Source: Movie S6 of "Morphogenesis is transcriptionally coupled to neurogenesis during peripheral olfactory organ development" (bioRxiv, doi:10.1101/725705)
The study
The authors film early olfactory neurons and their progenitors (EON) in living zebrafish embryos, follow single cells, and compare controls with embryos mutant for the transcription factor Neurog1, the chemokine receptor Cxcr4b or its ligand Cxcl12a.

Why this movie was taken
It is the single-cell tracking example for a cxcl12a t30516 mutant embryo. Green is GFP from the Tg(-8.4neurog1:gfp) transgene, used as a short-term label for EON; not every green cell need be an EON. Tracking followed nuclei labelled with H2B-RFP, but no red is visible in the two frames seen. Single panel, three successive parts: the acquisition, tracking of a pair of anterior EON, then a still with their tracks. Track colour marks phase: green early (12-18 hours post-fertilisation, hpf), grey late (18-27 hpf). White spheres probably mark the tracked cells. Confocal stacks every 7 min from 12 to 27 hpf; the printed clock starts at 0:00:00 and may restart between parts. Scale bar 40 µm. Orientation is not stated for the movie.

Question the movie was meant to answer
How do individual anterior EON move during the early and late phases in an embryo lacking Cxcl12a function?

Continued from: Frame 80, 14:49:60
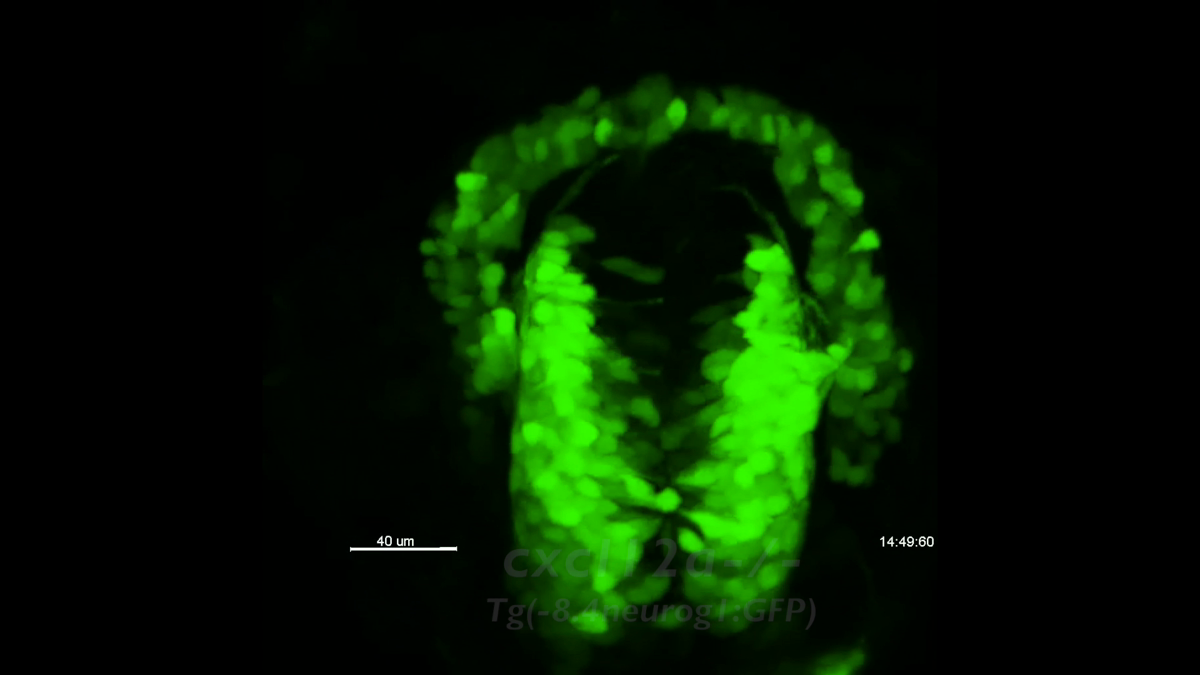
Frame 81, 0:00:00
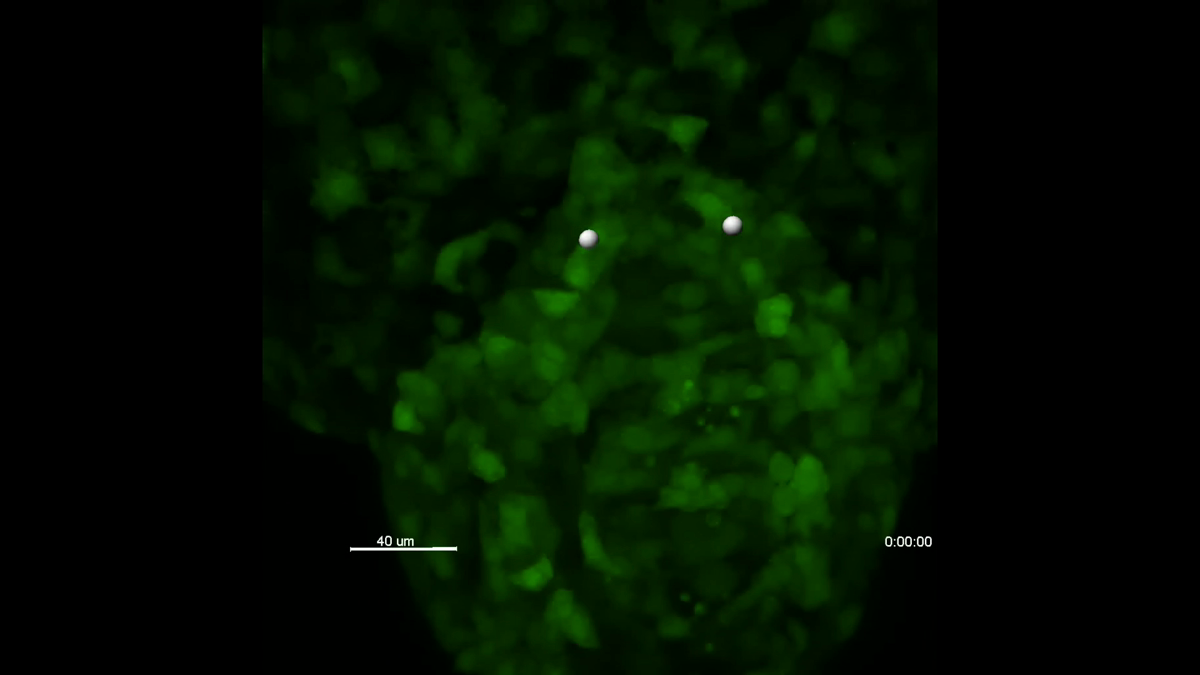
The same mutant embryo is back at its starting state, presumably about 12 hpf. The clock has restarted, so the drop in neurog1 reporter and the loss of the brain's neurogenic domain are not biological reversals.

The two spheres probably mark one anterior EON on each side, roughly 54 µm apart near the front of the neural tissue. Both sit among only moderately reporter-positive cells while brighter cells lie farther back, so these cells were probably chosen by position and later fate rather than by early GFP level.

In wild type, placode assembly brings front cells backward and rear cells forward, so my earlier emphasis on slow rear cells tests only half of convergence. If Cxcl12a guides this pair, its loss should weaken their backward movement during the early phase, about 12-18 hpf. Because the brain edge itself moves forward later, displacement must be judged against neighbouring tissue. Neither cell has moved yet.

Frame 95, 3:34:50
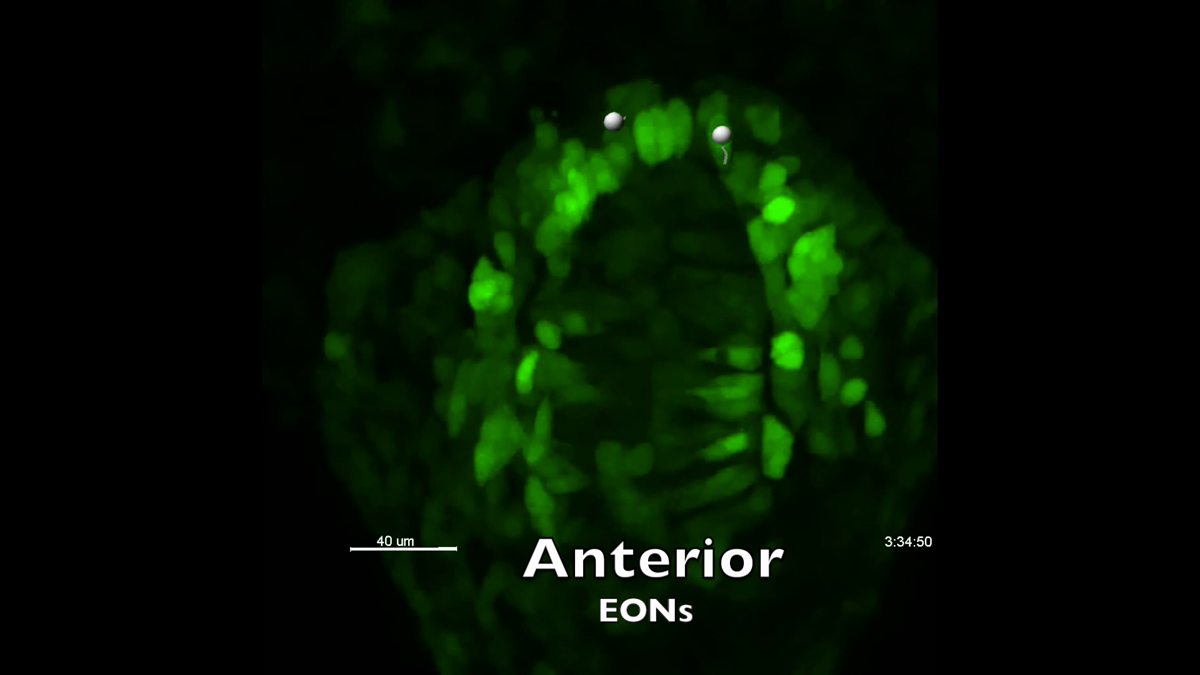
The two anterior EON, now labelled as such, have so far travelled forward. They end roughly 45 and 34 µm farther forward, with most of that displacement in the first hour. A bright neighbouring cell group appears to shift forward about as far over that hour, so much of the movement is probably carried by the growing head or by embryo drift rather than by EON crawling.

After that the cells mostly linger at the front. The pair narrows from about 54 to 33 µm by 2:02, perhaps as tissue converges toward the midline, then one cell moves outward and they separate to 41 µm. In the last half hour that cell barely moves while the adjacent front cluster advances about 4 µm, a very small relative lag.

By about 15.6 hpf, both remain within or beside the front arch, so some of its cells are EON and not only other lineages. Forward travel alone is not yet a defect: in the study's control tracking movie, the four anterior EON range over the same time from about 20 µm forward to about 12-16 µm backward. The mutant pair goes farther forward than any of them, but head drift could account for much of the difference.

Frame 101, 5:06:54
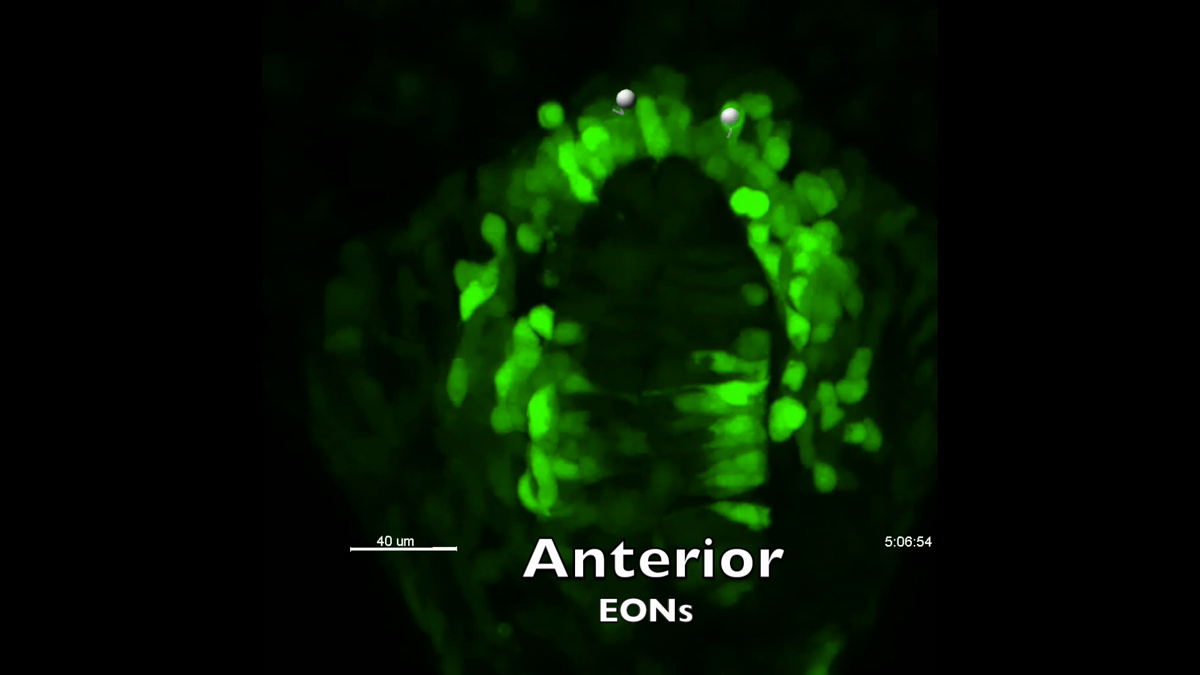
The two anterior EON still show no backward migration, and they now move slightly the wrong way relative to neighbouring tissue. Over 92 min they end about 7 and 8.5 µm farther forward, and their spacing hardly changes (41 to 39 µm). Their progress is uneven: one slips back about 2 µm by 4:05 before recovering, and both advance about 5 µm after 4:36. In that last stretch the brain's front edge and a bright outer cell nearby move only 1 µm or less, so passive carriage by the head, which I favoured earlier, is less likely to explain this step. These cells seem able to move but lack backward persistence, as expected if Cxcl12a supplies direction rather than motility; local cell intercalation could also push them.

Behind one EON, a tailed cell bridging the flank rounds up by 5:06 beside small GFP-positive specks, perhaps fragments of a dying cell, and the gap there stays open. At about 17.1 hpf, little of the early phase remains for convergence.

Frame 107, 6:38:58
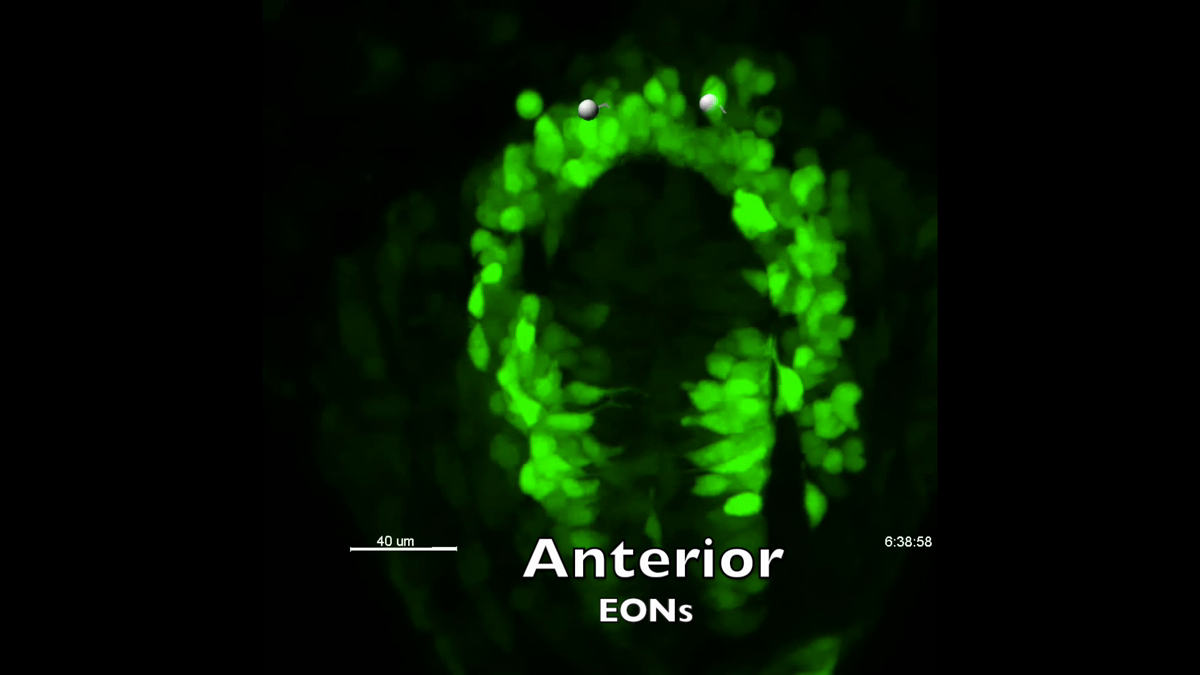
The two anterior EON are now behaving differently, but neither makes a sustained backward migration. Part of their motion is passive: the front of the brain and an isolated outer cell shift sideways by 7 to 8 µm, and one EON moves with them, also ending about 5 µm farther forward. The other travels about 14 µm outward and 4 µm backward, roughly 6 µm farther out than the shared shift. Its path includes a forward step by 6:08, so it can move on its own but holds its backward course poorly.

The forward-moving EON carries a thin backward process until about 5:37, then looks compact and oval by 6:08. Perhaps it extends protrusions without turning them into directed travel when Cxcl12a is missing.

On the other cell's flank, a bright angular cell becomes a two-lobed pair by 5:37, then separates, probably through division, while cells largely bridge the earlier gap. At about 18.6 hpf, the early phase has ended with both EON still in the front arch.

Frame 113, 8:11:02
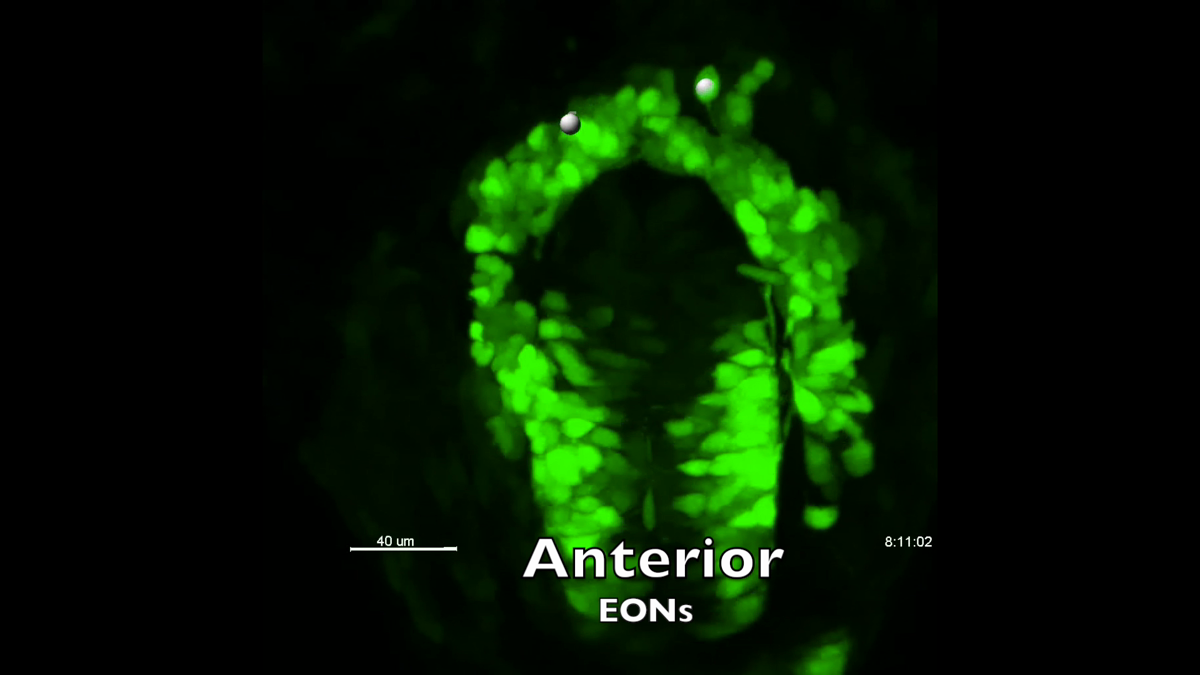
The two anterior EON have entered the late phase, at about 20.2 hpf, and still show no joint movement back toward a placode. One advances about 8 µm by 7:09, then slips back, ending 5 to 6 µm forward while the brain's front edge shifts 3 to 4 µm backward. It now sits clear of the front arch as a drop-shaped cell, tethered by a thin process pointing back into the arch. In other work, converging olfactory cells carry such protrusions in their direction of travel, and later trail axons anchored to the brain as their bodies are pushed away (PMC5561127). Either could explain this process, but it has not yet been followed by backward travel.

The other EON steps about 3 µm forward by 7:09, then turns outward and drops about 4 µm backward in each of the next two half hours, for a net 5 µm. The brain edge moves back only 2 to 3 µm over that last hour, so tissue movement explains only part of the drop. The pair is now about 53 µm apart. In the study's control tracking movie, all four anterior EON move 11 to 15 µm backward over the same 92 min, so the lack of shared backward movement here is not the normal late behaviour.

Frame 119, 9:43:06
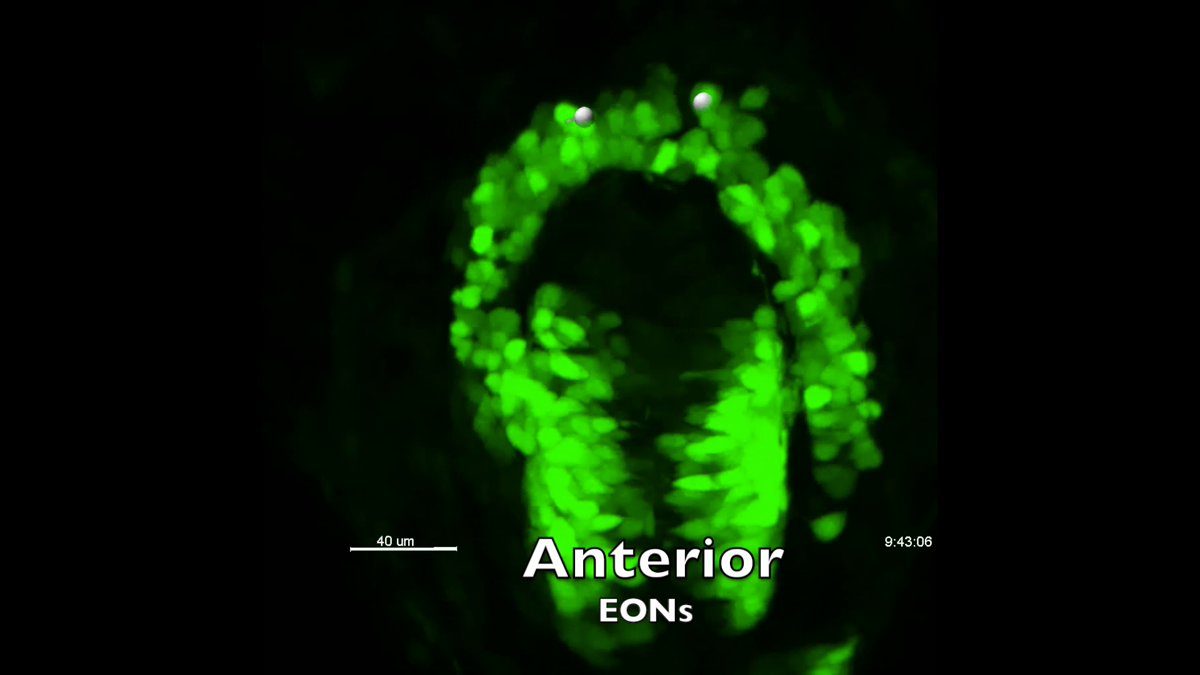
The two anterior EON are rearranging locally but still not converging backward together. The one tethered outside the front arch moves about 7 µm backward by 9:12, then recovers slightly, for a net 5 µm. It now touches cells at the arch surface, so its isolation was temporary. The brain's front edge and the isolated rear cell on that flank also shift backward by about 3 to 4 µm, so most of this return is probably tissue movement. Cells of the outer cluster packing in below it also help close the gap, and active pulling on the process would be a small contribution at most.

The other EON stays nearly still until 8:41, then moves about 5 µm toward the midline and 2 to 3 µm forward, against the backward shift of the brain edge, so crawling or neighbour intercalation is likely. Spacing falls from 53 to 45 µm, but by crosswise movement.

At about 21.7 hpf both remain at the front, as expected if they can move but lack Cxcl12a-dependent direction. Over the same interval all four anterior EON in the study's control tracking movie move another 9 to 12 µm backward and lie within compact groups beside the brain.

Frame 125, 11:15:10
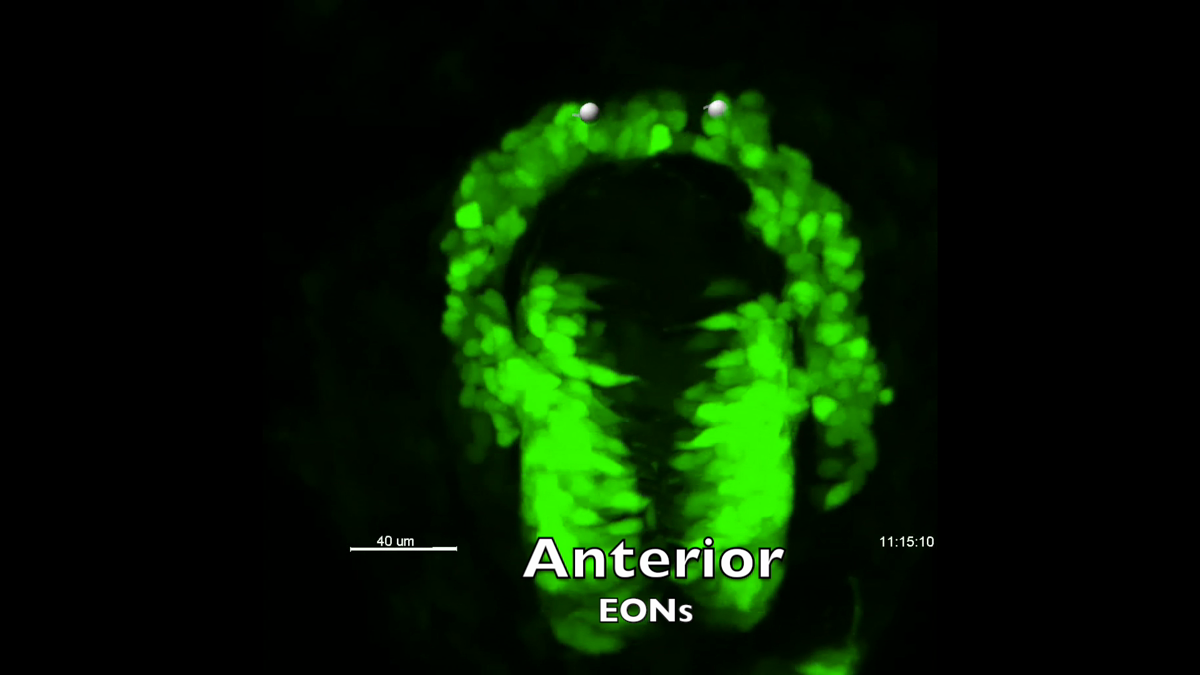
At about 23.3 hpf, the two anterior EON keep shifting without making a sustained journey backward. One moves about 5 µm outward by 10:44, then reverses by about 6 µm. The other first steps inward, then outward, ending about 5 µm out and 3 µm back. Their spacing goes from 45 to 42, 52 and 48 µm.

Meanwhile the brain's front edge advances about 5 µm and the outermost arch cells flatten onto it, so the arch thins. The outward EON therefore retreats about 8 µm relative to the brain edge, but an adjacent outer cell also stays back, so shared rearrangement as the brain expands is likelier than individual homing.

At the rear, the straggler advances about 11 µm while a bright cell ahead shifts slightly back, narrowing their gap from roughly 48 to 33 µm. My earlier emphasis on near-stationary rear cells was too strong: some local gathering continues without Cxcl12a. The bands still remain long.

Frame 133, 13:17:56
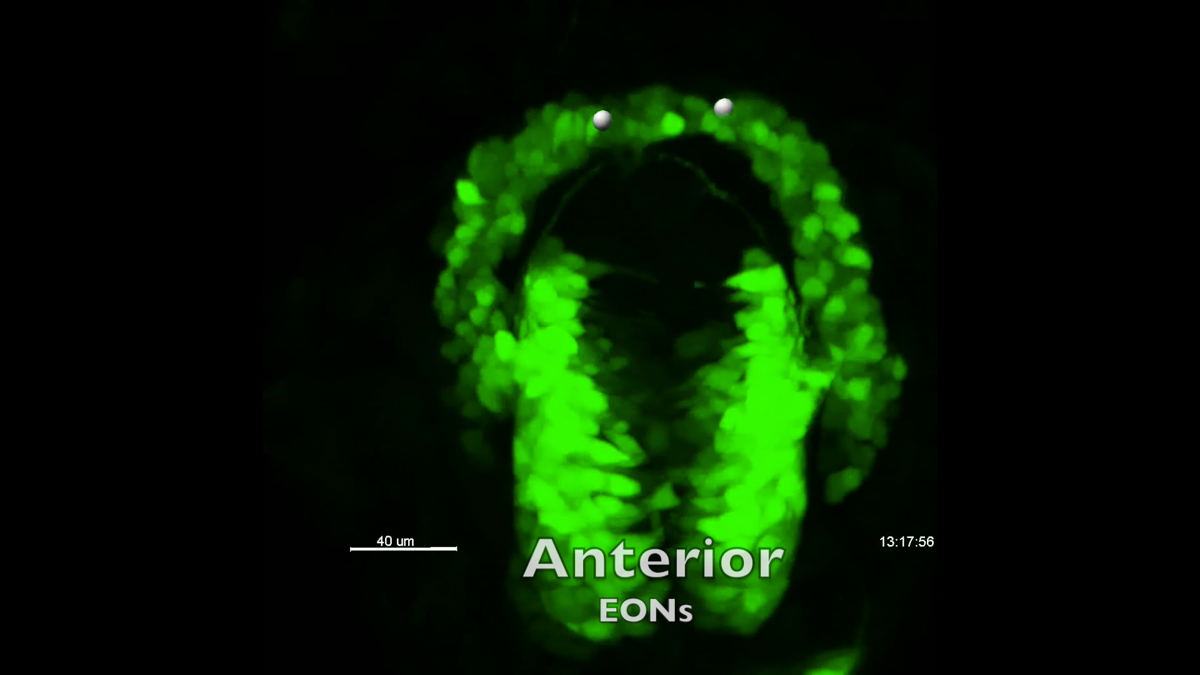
At about 25.3 hpf, the two anterior EON still jostle within the front arch instead of travelling back along its flanks. One barely moves until 11:45, then drops about 6 µm toward the brain by 12:16. A bright neighbouring cell advances about 3 µm over the same half hour, so passive carriage cannot explain this step; crawling or being displaced by neighbours could. The step is not sustained, because the EON then drifts 3 µm forward and ends about 5 µm nearer the midline. The other slips back 2 to 3 µm, recovers by 12:47 and ends slightly farther out. Their spacing hardly changes, from 48 to 46 µm.

These reversals again suggest motility without persistent direction in the absence of Cxcl12a, although restricted late movement may be normal.

At the rear, the straggler advances about 4 µm. On the other flank, the visible end of the band lies 10 to 15 µm farther forward, perhaps through slow gathering or loss of dim cells from view. Limited late shortening therefore remains possible, but both bands are still long.

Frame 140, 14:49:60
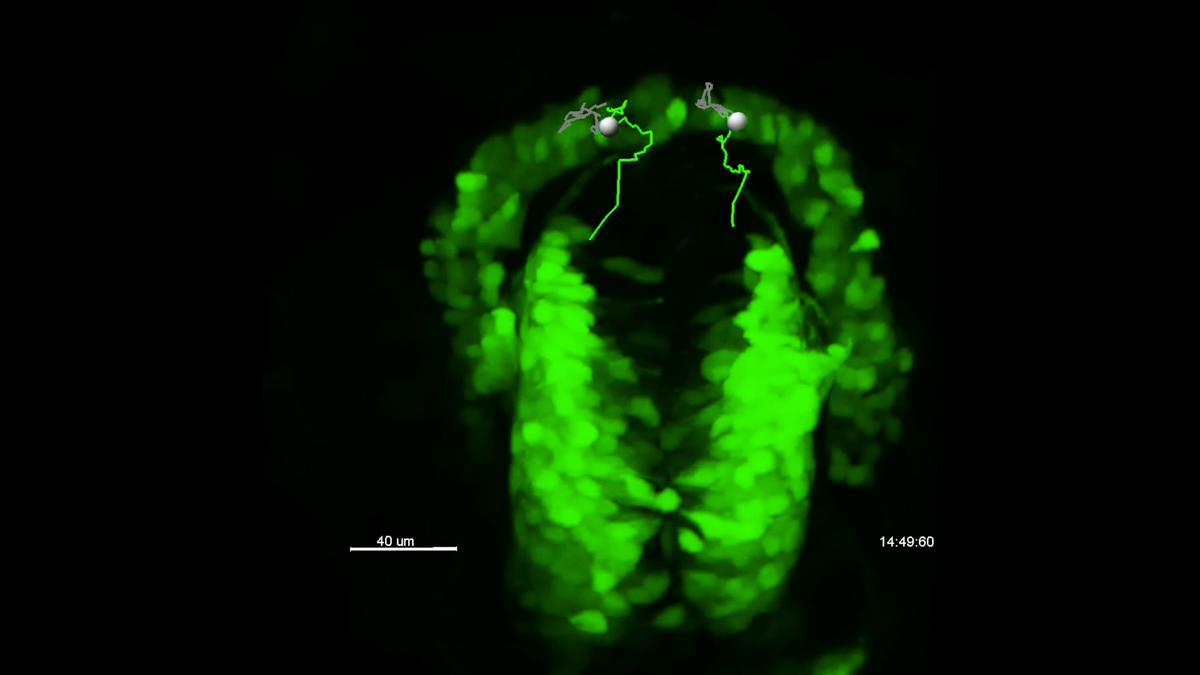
The tracks show two modes of movement, but neither is a sustained backward migration. In the early phase both anterior EON travel mainly forward, along paths that turn and loop once past their straight opening stretches. In the late phase each cell wanders within an area only about 15-17 µm across. Both finish about 40 µm ahead of their starts and remain in the front arch, at about 26.8 hpf. The early tracks begin over what is now brain, confirming that the paths include head growth or embryo drift, which neighbours shared.

In this last interval one EON slips back about 4 µm by 13:48 while a bright neighbour barely moves, then goes outward and stalls. That suggests crawling or local displacement, without lasting direction.

Together with the long bands, this supports a failure of directional guidance without Cxcl12a rather than lost motility. In the study's control tracking movie, anterior EON turn back by about 16 hpf at the latest, travel a further 25-40 µm backward and outward between about 18 and 22 hpf, and then settle. Confinement after about 22 hpf is therefore normal, but confinement that starts at 18 hpf in the front arch is not, so the absent movement spans the end of the early phase and the start of the late phase.

